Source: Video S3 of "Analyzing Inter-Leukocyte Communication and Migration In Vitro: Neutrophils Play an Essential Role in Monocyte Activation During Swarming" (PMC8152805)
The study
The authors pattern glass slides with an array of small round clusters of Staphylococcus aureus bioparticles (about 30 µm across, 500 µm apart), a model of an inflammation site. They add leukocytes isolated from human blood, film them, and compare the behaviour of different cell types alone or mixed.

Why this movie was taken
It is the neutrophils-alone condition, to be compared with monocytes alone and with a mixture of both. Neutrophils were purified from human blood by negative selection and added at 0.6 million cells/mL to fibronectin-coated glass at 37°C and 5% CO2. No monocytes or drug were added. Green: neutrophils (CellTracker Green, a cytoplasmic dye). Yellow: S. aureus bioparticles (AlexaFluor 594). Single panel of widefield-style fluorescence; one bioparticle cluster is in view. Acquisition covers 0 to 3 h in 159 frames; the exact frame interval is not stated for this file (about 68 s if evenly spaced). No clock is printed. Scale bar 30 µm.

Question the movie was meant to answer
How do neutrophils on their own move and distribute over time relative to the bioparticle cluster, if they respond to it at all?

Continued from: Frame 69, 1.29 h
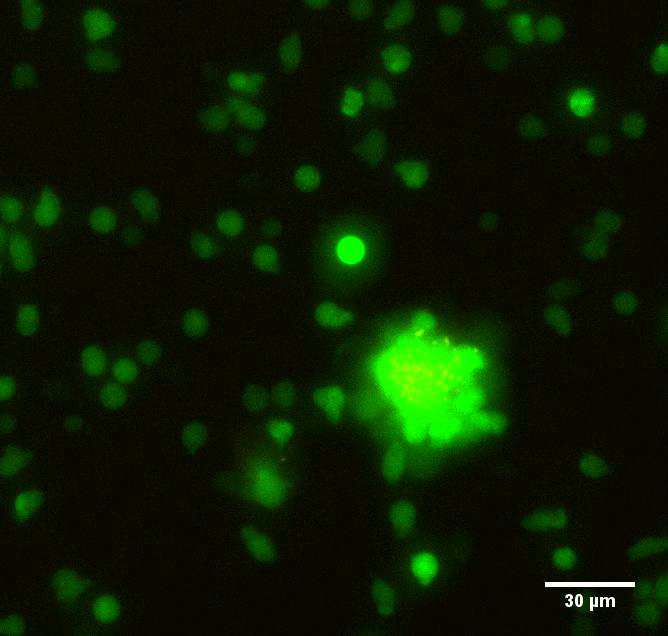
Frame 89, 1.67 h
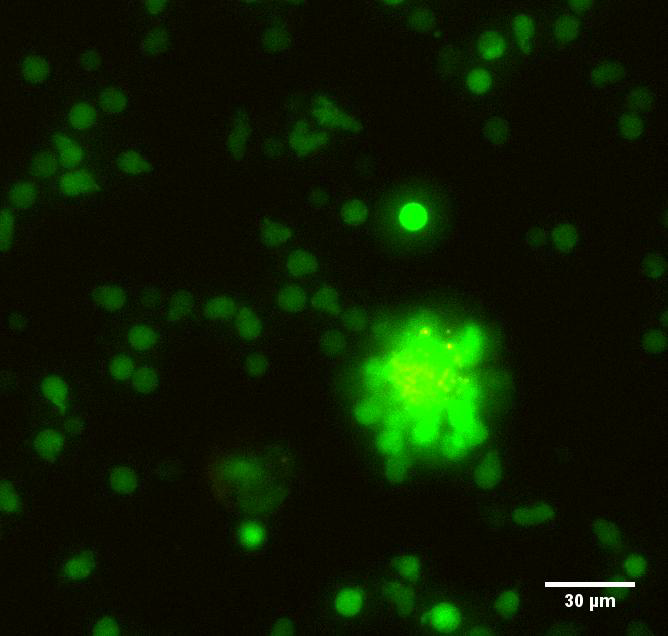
The swarm now grows only slowly, by roughly a tenth in area, while its edge keeps rearranging. The mass tightens and frays repeatedly: by 1.48 h dim neutrophils fringe its upper and right sides, and by 1.61 h bright arms extend sideways from its upper corners, then shorten within minutes. It ends about 45 by 55 µm with single lobed cells distinct along the lower edge. The packing I described earlier is therefore reversible, as expected if cortex contraction and cell–cell grip compete with crawling. A fixed shell of dead cells is unlikely.

The target itself begins to be remodelled. Particles on the upper arc, steady for over an hour, change position from about 1.35 h, and by 1.67 h two much brighter clumps stand there. Neutrophils are probably sweeping particles together or collecting them in phagosomes; in other work, human neutrophils swarming on killed S. aureus form actin rings around the particles (PMC10777075). This movie cannot show which side of the membrane they are on.

A loose file now reaches the upper-left edge. Round neighbours have drifted roughly 10 µm the same way, so chemotaxis accounts for only part of it at most. The cluster below the swarm forms and disperses, and the right stays sparse. Around the stray particle, bright neutrophils come and go without building a swarm.

Weak relay could cap growth, as could receptor desensitisation; GRK2 limits swarming this way in mice (PMC9038224).

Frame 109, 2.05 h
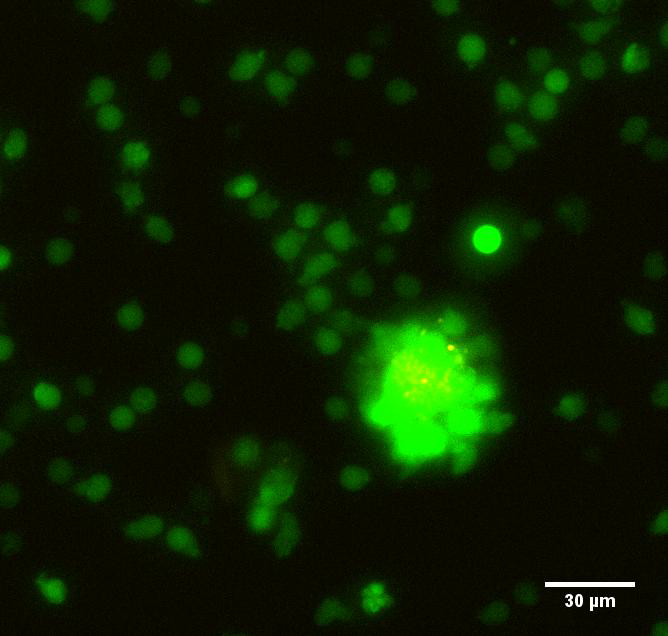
The swarm remains at its plateau, about 50 by 55 µm, with neutrophils exchanging and repacking at its edge. A bright lobe at the lower right retracts between 1.73 and 1.80 h, and a cell pointing from the top is no longer distinct by 1.86 h. Separate lower cells then merge into a continuous bright lobe, probably through cell–cell grip and contraction, though stacked cells also brighten CellTracker signal.

Supply is not the limit: the upper-left file I described did not simply feed in. It pulls back, a chain comes close again by 1.92 h, and about a dozen cells finally loiter there unabsorbed. The very bright round cell and a dim one left of the swarm both slide about 25 µm rightward while a pair farther left stays put, so uneven drift may build this crowd. Weak attraction or poor retention could both hold growth down.

Around the stray particle, several neutrophils line up but form no comparable swarm. Below, a bright neutrophil becomes knobbly, suggesting blebbing or ruffling; death cannot be inferred. Within the swarm, particles continue to gather into fewer, brighter clumps, including one near the centre by the end. Neutrophils are probably packing them together, but pulling from outside and engulfment would look alike here.

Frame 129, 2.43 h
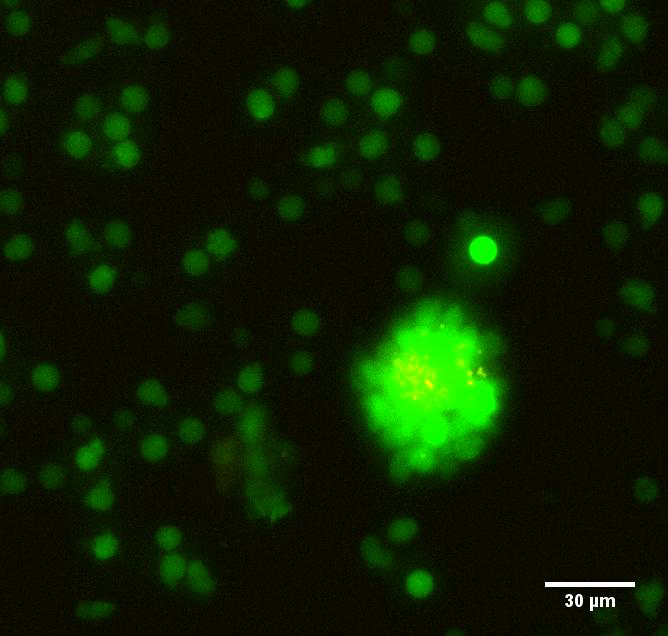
The swarm stays near its plateau, about 50 by 60 µm, with neutrophils arriving slowly while the mass reshapes. Its lower end draws into a wedge by 2.18 h, then breaks into rounded lobes, leaving a rosette in which individual edge cells stand out. Local contraction followed by loosening of cell–cell grip probably explains this.

The upper-left crowd mostly clears instead of merging. A short file nears the upper edge around 2.24 h, but few cells remain there by the end. One irregular neutrophil probably joins the left flank, so capture continues, though poorly.

The strongest change concerns the bacteria: the right side of the particle patch comes apart. Bright particles at the upper right hold their place until 2.24 h. They and the fainter strands beside them then regroup into a few bright clumps, the outermost roughly 10–13 µm farther out by 2.43 h, with a gap where the strands had been. Moving neutrophils are probably dragging or carrying them, whether attached or engulfed.

Below, what is probably the same knobbly neutrophil rounds up by 2.18 h and keeps its CellTracker, so its blebbing or ruffling was reversible. The stray target still builds no comparable swarm.

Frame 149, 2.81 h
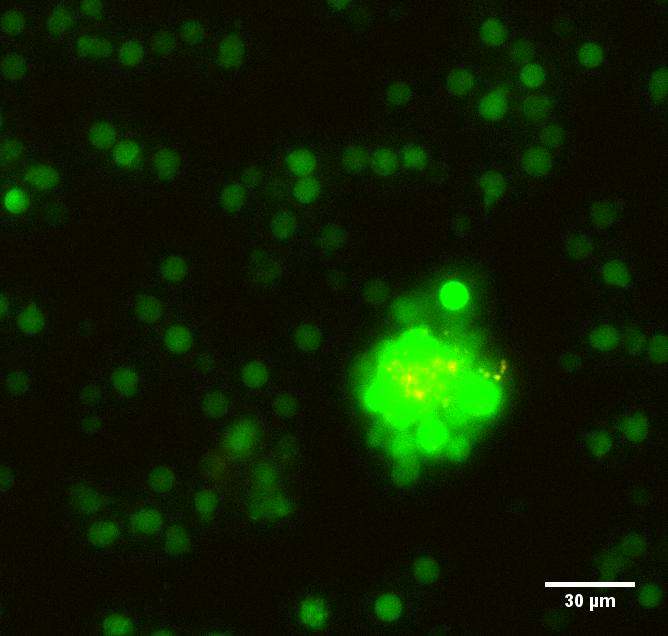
The swarm stays at its plateau and repacks instead of growing. Its upper edge pulls back roughly 9 µm by 2.62 h, while distinct rounded neutrophils remain around the lower rim. Dim, blurred cells then bridge the space between the retracted edge and the very bright round neutrophil.

That bright cell, stationary for almost half an hour, moves toward the swarm in two steps, about 12 µm between 2.56 and 2.62 h and 8 µm after 2.75 h, ending almost against it. It stays round throughout, and a dim neighbour does not share these steps, so uniform drift is a poor explanation. Bridging neutrophils may be tugging it through adhesive contacts, though weak crawling is possible. It may now be being captured.

The displaced particles shift outward another 6–7 µm and persist at the upper-right rim, supporting transport by moving neutrophils, attached or engulfed. Elsewhere, a row of neutrophils waits above without closing in, and cells at the stray target keep exchanging, so long-range recruitment remains weak.

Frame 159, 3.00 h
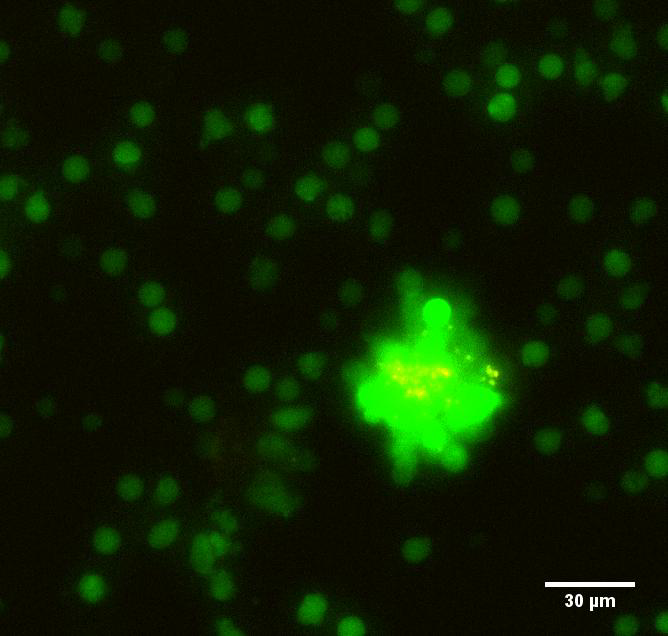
The swarm ends the movie still active at its edge, now incorporating the very bright round neutrophil. Neighbours fill the gap around it by 2.91 h, as it moves about 10 µm inward in two steps with a pause between. It then shifts some 4-5 µm back out by 2.96 h while staying linked to the mass by a bright neck of cells. This yielding position and its unchanged round shape suggest adhesive tugging by neighbours more than its own crawling, and support capture.

The displaced particles rearrange and end about 4 µm closer to the mass, so the neutrophils handling them do not simply carry them away. Little of the original speckle pattern survives: the upper arc is mostly gone and the rest lies in a compact, clumped patch. The swarm has thus taken its target apart mechanically, although engulfment remains unproven.

To the right, one neutrophil elongates, crawls roughly 13 µm toward the swarm between 2.91 and 2.94 h, then rounds up and stalls about 10 µm short. Below the stray target, about ten neutrophils crowd and partly disperse.

Over three hours, then, neutrophils alone started and sustained a swarm, but recruitment stayed local and growth slowed with many cells unrecruited, probably because relay was weak or restrained.

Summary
Human neutrophils begin scattered and mostly round, then polarise and crawl with mixed headings, making brief visits to the bacterial target (0-0.27 h). Around 0.32 h one neutrophil spreads over the particles and stays, probably through phagocytic receptors and integrins. Thin, dim cells join it from about 0.36 h, a chain reaches the upper left by 0.47 h, and cells pile up by 0.57 h. By 0.70 h at least a dozen overlap or touch the target, and nearby cells show net inward movement, so recruitment has become self-reinforcing. In other work, engaged neutrophils relay LTB4 (PMC9038224); that probably happens here, but no mediator was imaged. The swarm reaches about 47 by 59 µm by 0.91 h and compacts by 1.29 h. It then enlarges by only about a fifth to a quarter by 2.66 h while edge cells join, retract and repack. From about 1.35 h the particle patch is also taken apart: particles shift, gather into brighter clumps and, after 2.24 h, are moved outward. The movie ends at 3.00 h with the very bright round neutrophil incorporated and many others still outside. Growth therefore slows despite available cells, perhaps through short attractant reach, receptor desensitisation or poor retention.

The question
Neutrophils alone do respond to the cluster: they move from a scattered distribution to one persistent, compact swarm centred on it. Accumulation is clear from the frames at 0.00, 0.47, 1.29 and 3.00 h, with onset at about 0.5-0.7 h and slow growth after about 0.9-1.3 h. Directed migration has moderate support. Once drift is removed, cells 20-45 µm away move inward at about 0.7-1 µm/min from roughly 0.6 to 0.9 h, more than around almost any other point in the field, but show no clear bias before or after. Random encounter, drift and retention still contribute. Recruitment looks local, and distant neutrophils stay dispersed, although about a third fewer are free by 1.3 h. In the companion movies, monocytes alone leave only a few cells on the target, whereas the mixture also builds a dense neutrophil-containing swarm. One cluster per condition without a bacteria-free control cannot show how general this is, and overlapping cells prevent an exact count.

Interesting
1. One neutrophil engages stably from 0.32 h, before the crowd forms. It could be a pioneer that starts the relay; confidence is low to moderate, because timing is not cause and other thin cells soon join it. Track many clusters, block LTB4 receptor BLT1, or ablate the first engaged cell.

2. The swarm keeps remodelling while growing slowly, and it dismantles its target. One particle is displaced beyond the rim at about 0.91-0.99 h, bright clumps form from about 1.35 h, and the right side of the patch moves outward after 2.24 h. I am confident of this rearrangement and fairly confident that neutrophils cause it, but unsure of engulfment, since a particle stays visible either way. In other work, human neutrophils on such patches form actin rings around particles (PMC10777075). Confocal imaging with pH-sensitive particles and an outside-only label would separate uptake from dragging; myosin II inhibition would test contractility.

3. The very bright round neutrophil stays round for hours and is briefly crowded near 1.10 h. It sits still from about 2.1 to 2.56 h, then is drawn into the swarm in steps. Neighbours may tug an impaired or dying cell; confidence is low to moderate, since weak crawling could contribute. Add viability and annexin V dyes, and block β2 integrins.

